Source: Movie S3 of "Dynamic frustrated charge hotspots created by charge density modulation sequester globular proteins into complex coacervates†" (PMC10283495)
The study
The authors make cell-free complex coacervates (polymer-rich liquid droplets) by mixing a positively charged polypeptide, poly-L-lysine, with a negatively charged PEG-poly(aspartic acid) block copolymer. They lower the polyanion's linear charge density (σ) by attaching uncharged side groups, and study how the droplets behave with folded globular proteins, as a synthetic model of biological condensates.

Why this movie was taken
It tests ready-made droplets, with protein supplied after they have formed. The polyanion is PEG-P(Asp-Pr-OH), carrying hydroxypropyl groups, σ = 0.46. The droplets were pre-loaded with bovine serum albumin labelled with FITC (green). The second protein, β-galactosidase labelled with rhodamine (red), is the one supplied to them. There are no cells. It is a single two-colour fluorescence view; the printed clock runs from 0m00s to 98m00s, about 1 min per frame judging from the frame count. Scale bar 50 µm. The microscope, salt level and exact moment of protein addition are not stated for this movie.

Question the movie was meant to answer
How are the red and green proteins distributed between the pre-formed droplets and their surroundings, and does this change over time?

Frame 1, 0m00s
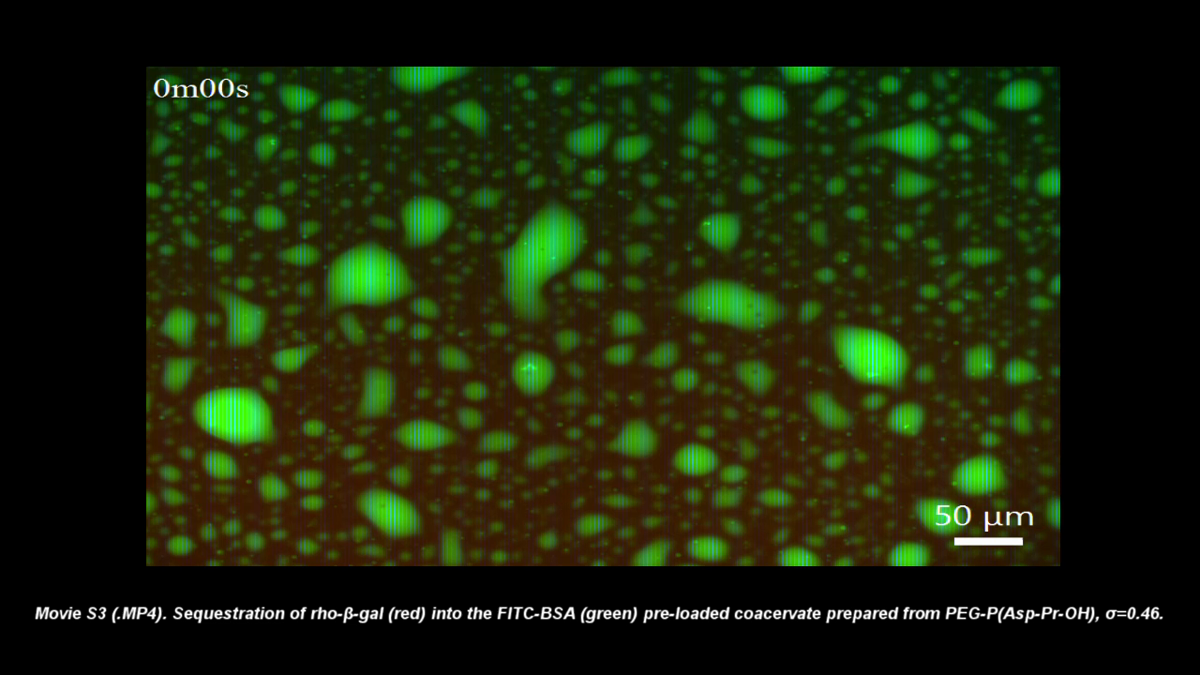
These droplets form when positively charged poly-L-lysine pairs with negatively charged PEG-P(Asp-Pr-OH) and the two separate from water as a dense, polymer-rich liquid, much as multivalent biomolecules do in cellular condensates. Hydroxypropyl groups leave this polyanion with roughly half its charge density, which probably weakens its hold on polylysine and frees lysine charges to bind folded proteins. BSA and β-galactosidase are both acidic and net negative near neutral pH, so each could take up those sites, but β-galactosidase is a tetramer of about 465 kDa against 66 kDa for BSA. The experiment asks whether the larger enzyme can enter ready-made droplets, and whether the resident BSA stays or is displaced.

At the start, BSA is strongly concentrated in the droplets, with little signal between them. Larger droplets look brighter, probably because they are thicker rather than richer in BSA. Many are tapered or angular rather than round, suggesting that they wet and pin to the surface. β-galactosidase gives a faint haze in the surrounding solution and no obvious enrichment inside droplets, although strong BSA signal could mask a little. The haze is stronger toward one side of the field, which could mean enzyme arriving from there, or uneven illumination.

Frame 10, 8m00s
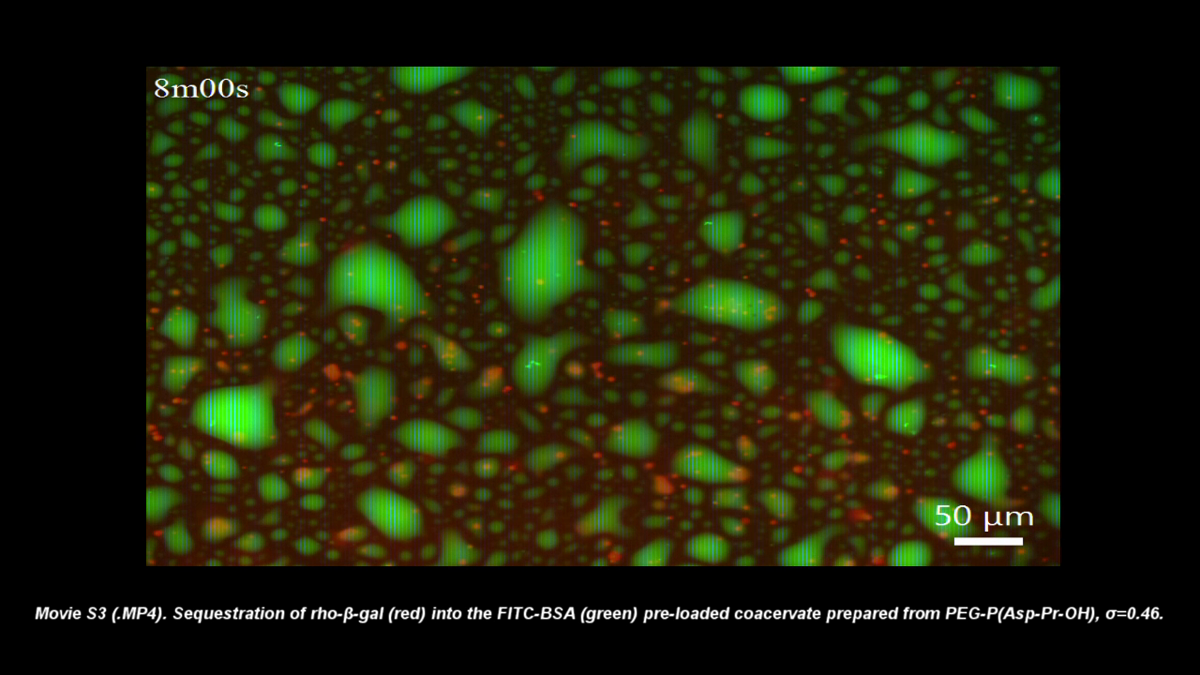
Β-galactosidase is now collecting into discrete, enzyme-rich bodies rather than seeping evenly into the droplets. The first specks appear at about 2-3 minutes and multiply quickly after 5, mostly on the side where the haze was stronger. That haze flattens from a twofold to about a 1.4-fold difference within the first minute, while BSA signal between droplets is even across the field; both favour incoming enzyme over uneven illumination. Several bodies first appear as broad, blurred discs and sharpen in place within a minute or two, so they are settling from above. They are probably β-galactosidase complexed with polylysine left in solution, although pre-existing enzyme aggregates are possible. The authors' companion movie without BSA shows similar enzyme flecks, so resident BSA is not needed to make them.

Several bodies now overlap BSA droplets as mixed-signal spots, but this single view cannot tell whether they sit on the surface or inside. The large droplets show no obvious diffuse β-galactosidase, so any uptake is still local. BSA stays concentrated in the droplets, with no clear release into the surroundings.

The droplets remain liquid: neighbouring pairs fuse, and the S-shaped central droplet fills out between 2 and 4 minutes, as surface tension would drive.

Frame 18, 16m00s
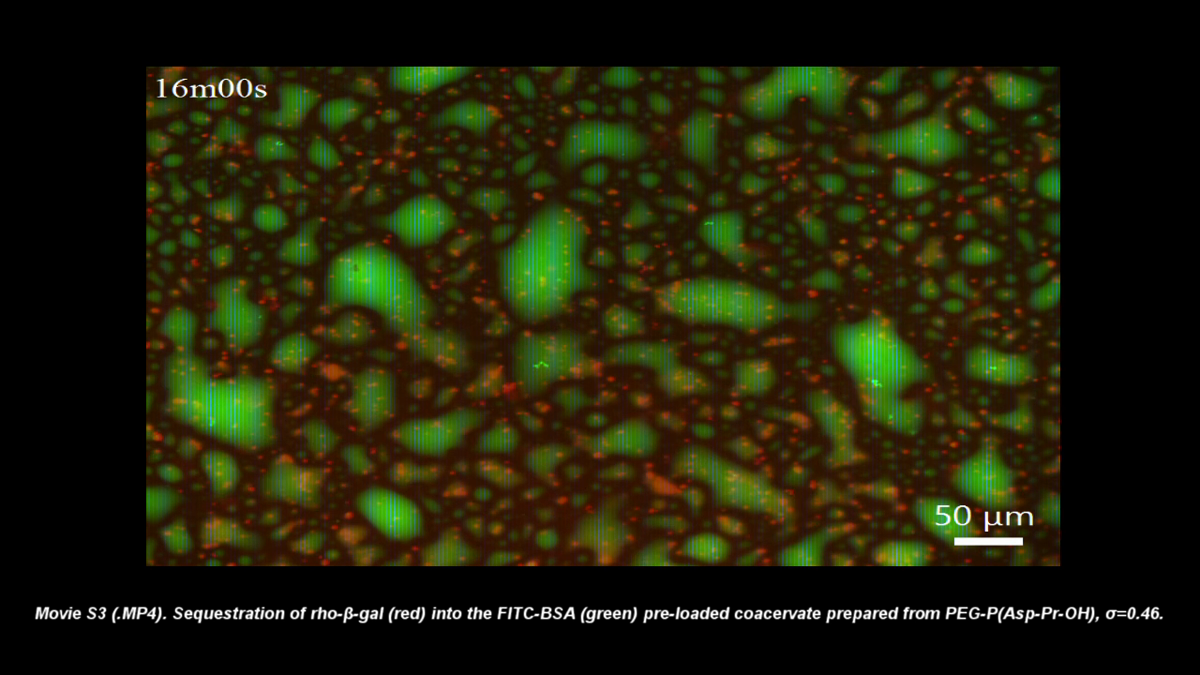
Β-galactosidase bodies now reach almost the whole population. They stud droplets across the field, including the side that had few at 8 minutes, and many small droplets carry mixed enzyme and BSA signal. The enzyme stays as discrete spots within the outlines of large droplets instead of spreading evenly. Probably its complexes with polylysine dissolve or exchange slowly, though some spots may sit on the surface or on the glass beneath.

The droplets also coarsen: distinct droplets in view fall from roughly 460 to 350 in these 8 minutes. The large droplet near one edge joins its neighbour at about 15-16 minutes, another merges with the droplet below it, and a large droplet now bent to one side extends a bridge toward a smaller one. At 16 minutes these newly joined bodies are still irregular, with open notches; wetting and pinning probably slow the pull of surface tension.

BSA remains concentrated in the droplets, but some dim as they broaden or fuse. Spreading explains this best: BSA signal summed over the field is essentially unchanged since 8 minutes, and none of it appears as a rise in the surroundings.

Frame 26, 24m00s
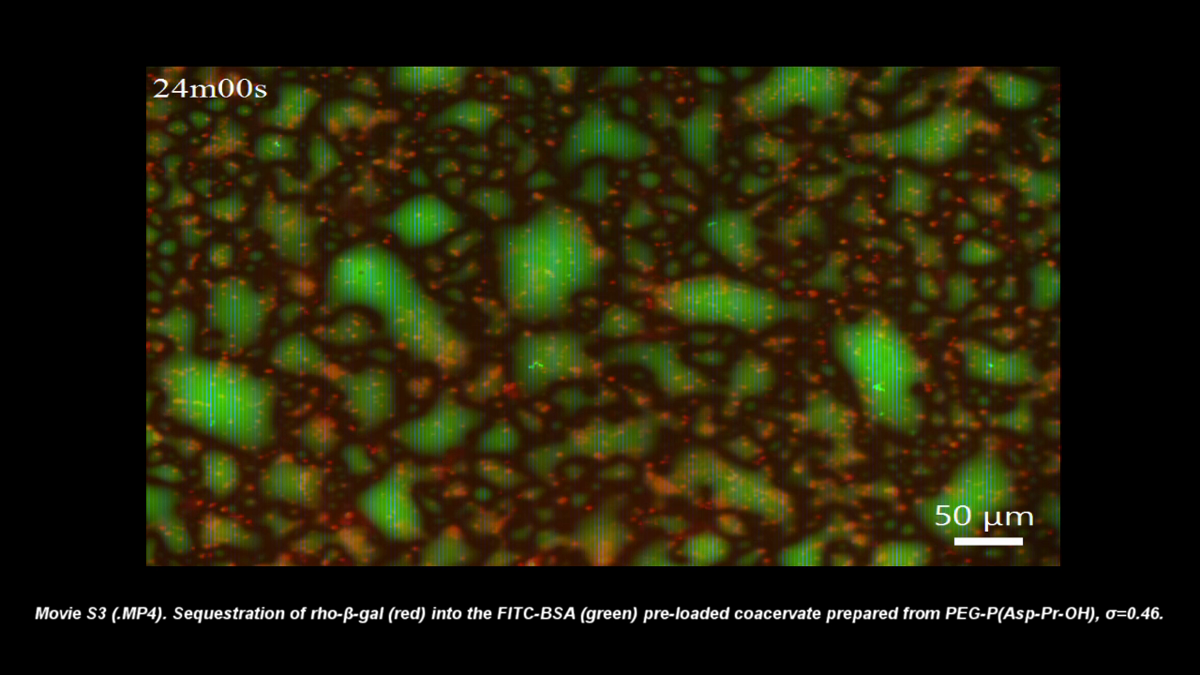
Fusion is now carrying β-galactosidase into large droplets, because the small droplets they absorb already hold the enzyme. Distinct droplets fall from roughly 350 to 240 over these 8 minutes. The bent droplet's bridge widens into a full arm by about 19-20 minutes as BSA-rich liquid fills it, yet its far end stays mixed and studded with enzyme through 24 minutes. The coacervate therefore flows faster than the enzyme spreads through it, which fits slowly dissolving complexes or spots held at a surface. The central droplet broadens abruptly by 23 minutes, apparently by taking in material at its side, and blurred enzyme patches gather over it.

Surface tension compacts the fused droplets: the one near the edge fills its notch within about a minute, and another recess also fills. Wetting still leaves them angular.

Blurred enzyme patches keep appearing among the droplets, probably fresh material settling. Between the spots, the large droplets now also carry a faint β-galactosidase haze that was absent at 8 minutes. It rises while their BSA falls, so it is not spill-over from BSA; it could be enzyme spreading through the liquid, or unresolved and out-of-focus spots. BSA still dominates the large droplets, with no rise outside to suggest displacement.

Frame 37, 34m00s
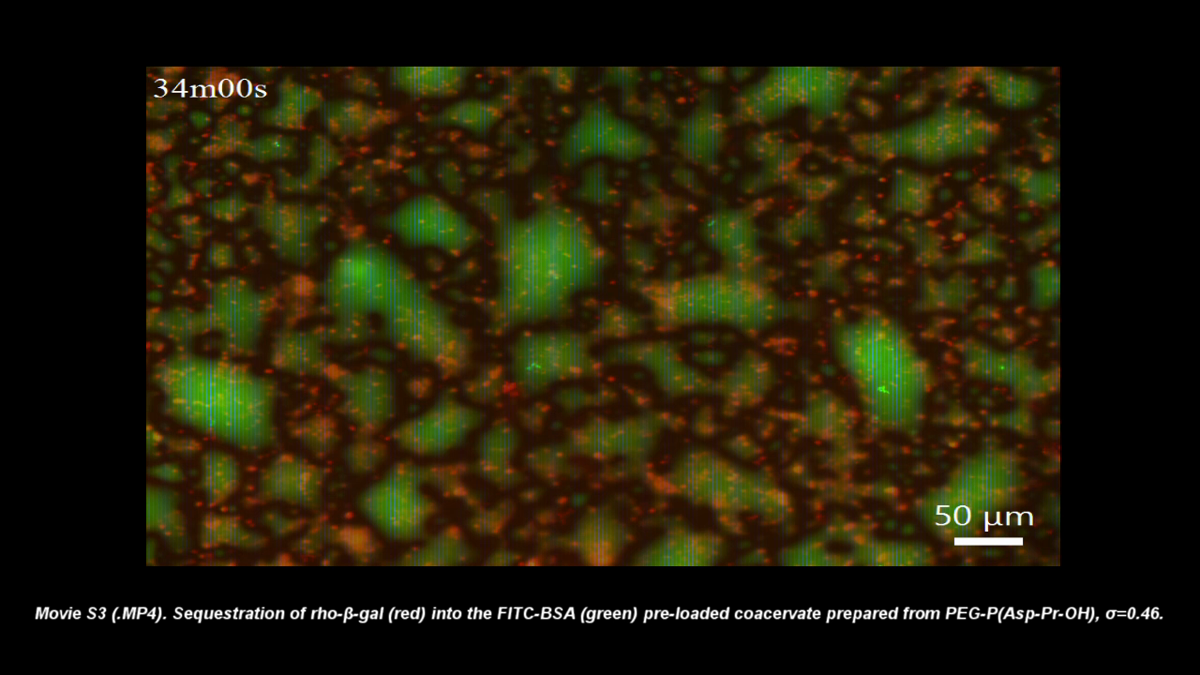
Β-galactosidase is still joining the droplet population mainly as discrete bodies, while mergers spread mixed-protein material. The elongated droplet, BSA-dominated at 24 minutes, grows dimmer and more mixed by 30-34 minutes. Part of this is fusion: a smaller neighbour grows toward it, touches it by 33 minutes and is bridged to it by 34. Its enzyme-rich end persists. Spots still stand out over the large droplets, but the faint enzyme haze between them grows as well. Between droplets, enzyme-rich bodies gather into clusters that also stay distinct.

The coacervate still flows: the brightest droplet fills its side notch between 25 and 27 minutes, probably driven by surface tension, and a small droplet at the lower edge is lost among its neighbours over the same minutes. Small droplets are linking into branched patches, so distinct droplets fall from roughly 240 to 150. A bright BSA clump in the notched droplet hardly moves meanwhile, suggesting it is pinned, perhaps to the glass.

BSA signal falls in many large droplets, including the bent and central ones, but BSA summed over the field up to 33 minutes matches its starting value. BSA-rich liquid has therefore mostly spread over more of the surface rather than bleached or escaped. At 34 minutes both proteins dip briefly across the whole field, which exaggerates the dimming. The surroundings do not brighten with BSA, so displacement is still not shown.

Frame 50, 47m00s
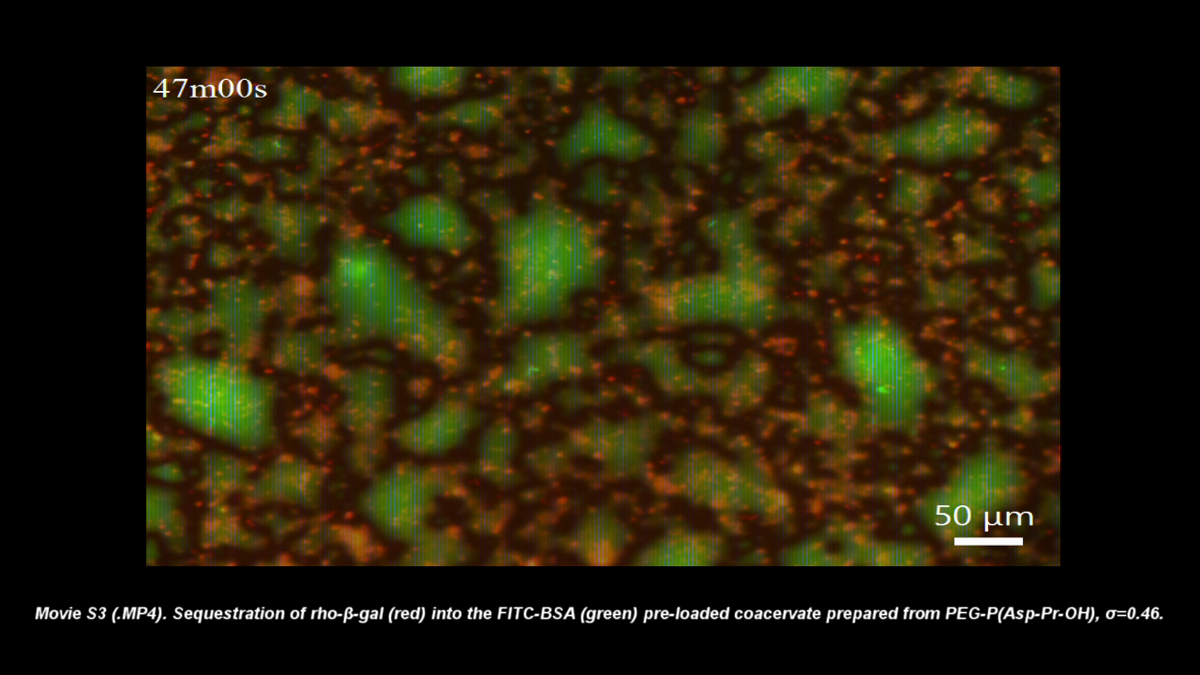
Β-galactosidase is increasingly held in mixed-protein material, as BSA-containing coacervate merges with and engulfs enzyme-rich bodies. The dense enzyme cluster beside the central droplets excludes BSA until 43 minutes. BSA signal there then doubles by 45 minutes, while the cluster's enzyme signal stays as strong as before. A neighbouring droplet therefore flowed over or around it; the cluster did not detach. Many small bodies also look more mixed, as thin coacervate spreads among them.

Small droplets are now linking into a branched, mixed-protein network, and only roughly 90 separate bodies remain of about 150 at 34 minutes. Enzyme signal over the droplets is still rising, but the number of resolved enzyme bodies levels off at about 40 minutes, so their arrival is probably slowing.

The liquid still relaxes in sudden steps. The bent droplet holds its recess to 40 minutes, then fills it by 43 and becomes a wedge, as if a pinned edge let go. Its enzyme-rich end remains distinct, so flow has still not mixed the proteins evenly. Nearby, two droplets below it join, and another broadens into its neighbour.

BSA remains most concentrated in the largest droplets, with no visible release into the surroundings.

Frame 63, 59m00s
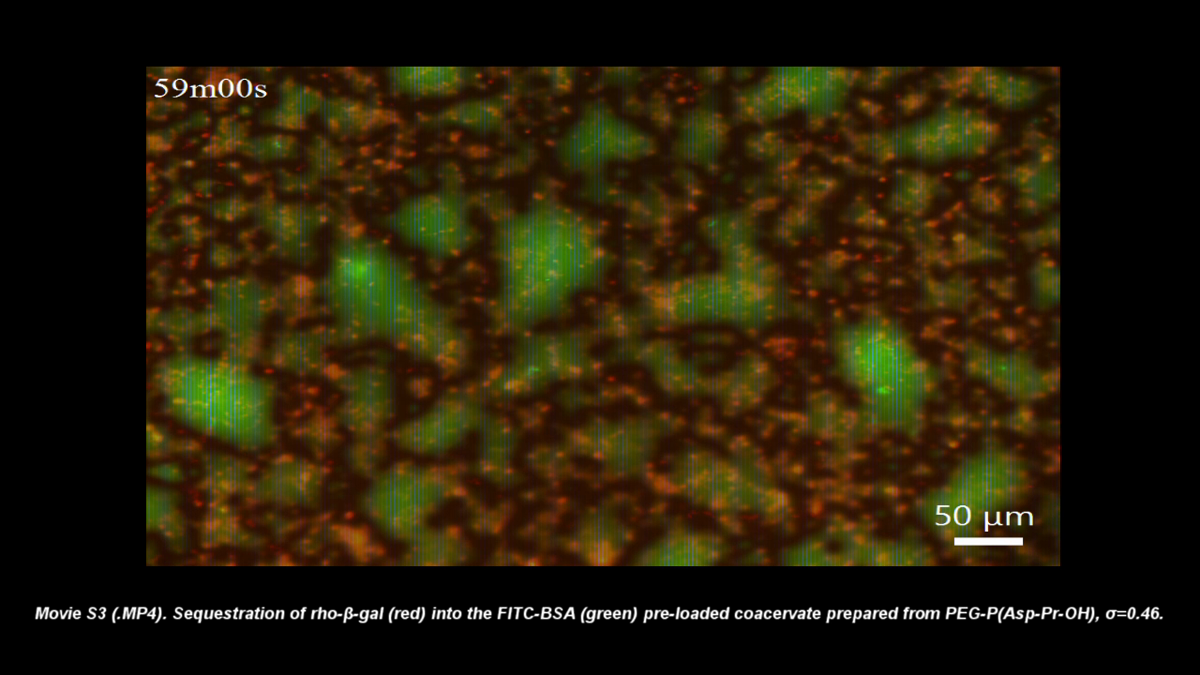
The system has slowed: coacervate droplets still relax and join locally, but most keep their neighbours and outlines, so the rapid coarsening phase seems largely over. Wetting and pinning probably hold these shapes. The supply of incoming β-galactosidase also seems to be running out, since enzyme-rich bodies are no more numerous and enzyme signal over the droplets has stopped rising.

The enzyme spots over the large central droplet keep nearly the same arrangement for 12 minutes. They do not visibly dissolve or blend, which fits solid-like polylysine complexes or attachment at a surface. Lack of movement alone cannot separate these, because micrometre-sized bodies would also drift little in a viscous coacervate.

The smaller droplet beside it becomes more angular by about 53 minutes and loses BSA signal, probably as it spreads. The small droplet isolated within a clear ring beneath the bent droplet stays distinct to 57 minutes, then opens onto the mixed-protein patch below it at 58 and dims at once. That is fusion and drainage, not slow BSA loss. The brightest droplets stay BSA-dominated and the surroundings do not brighten, so enzyme has accumulated without demonstrated BSA displacement.

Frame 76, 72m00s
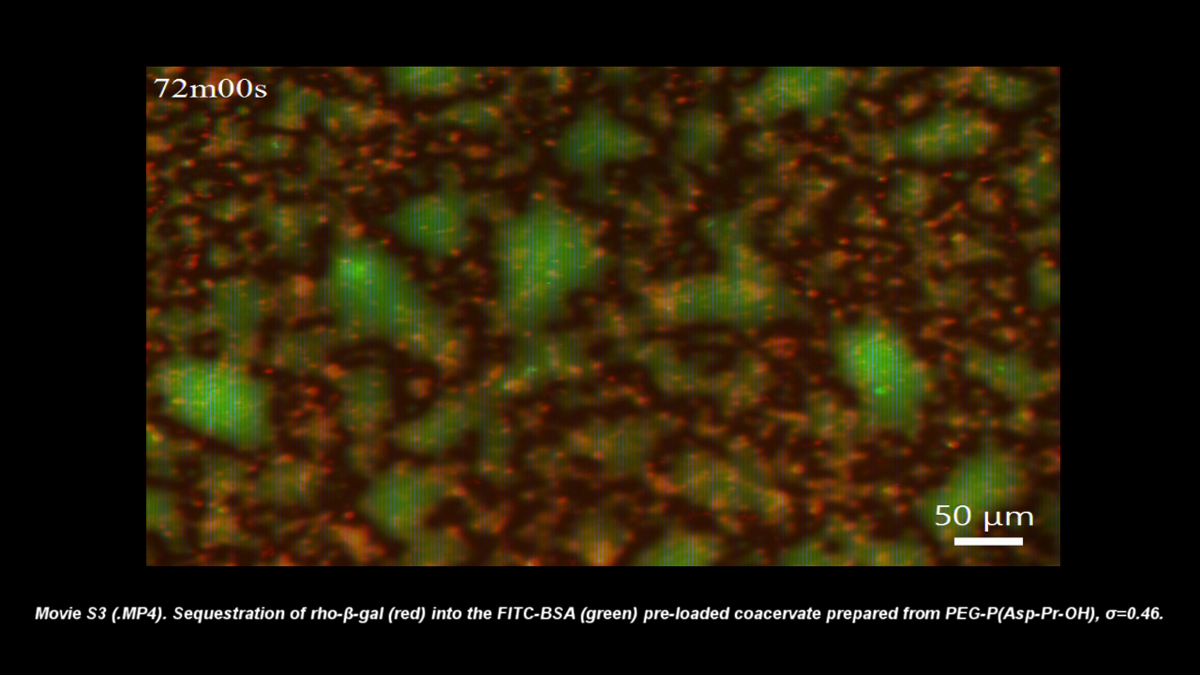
The coacervate is now nearly arrested: the large droplets keep their outlines and neighbours for 13 minutes, and the arm of the bent droplet still has not mixed evenly. Wetting and pinning probably leave little surface tension free to drive further fusion.

The clearest change is local. A small BSA-rich droplet near the edge droplet, distinct at 59 minutes, broadens and dims at 60 as it joins the mixed-protein patch beside it. The droplet and patch together keep their BSA signal, so the liquid has spread into its neighbour rather than lost protein. The ring droplet beneath the bent one, already opened to its neighbour, drains a little further.

The balance of enzyme to BSA in the thin mixed material does not rise further, so neither uptake of enzyme nor loss of BSA is evident there. The β-galactosidase spots soften both over droplets and between them, and the bright BSA clumps soften with them, which fits focus drift better than the enzyme finally dissolving into the coacervate. BSA still dominates the large droplets, with no visible rise outside to show displacement.

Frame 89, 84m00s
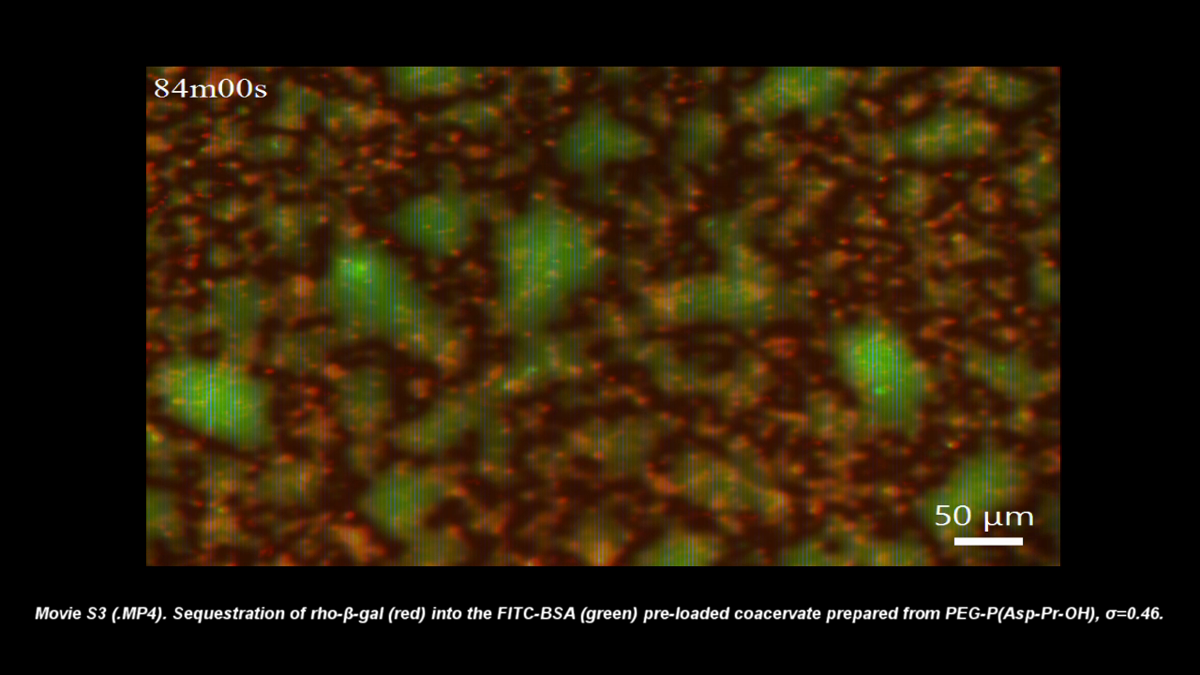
The coacervate did not visibly change over these 12 minutes. The large droplets keep their outlines and neighbours, no clear merger occurs, and the β-galactosidase bodies between them hold their arrangement with no clear new arrivals. Incoming enzyme has probably run out or become bound.

BSA-dominated large droplets still sit among thin mixed-protein material, and neither visibly shifts toward the other's composition. Either exchange of protein between them is very slow, or enzyme-rich complexes and BSA-rich coacervate are distinct phases in balance; the stable pattern alone cannot tell these apart. The irregular outlines do suggest that the shapes are kinetically trapped. The bright BSA clumps and enzyme spots also stay put, as expected for pinned or solid-like material.

BSA signal hardly falls now, although imaging continues. That weakens steady FITC bleaching as the cause of the earlier dimming and favours spreading and fusion. β-galactosidase signal creeps up evenly over droplets and the spaces between them, so their contrast does not change; this could be dilute enzyme above the focus or a drift in illumination, but not further capture. The surroundings still show no BSA rise, so displacement remains undemonstrated.

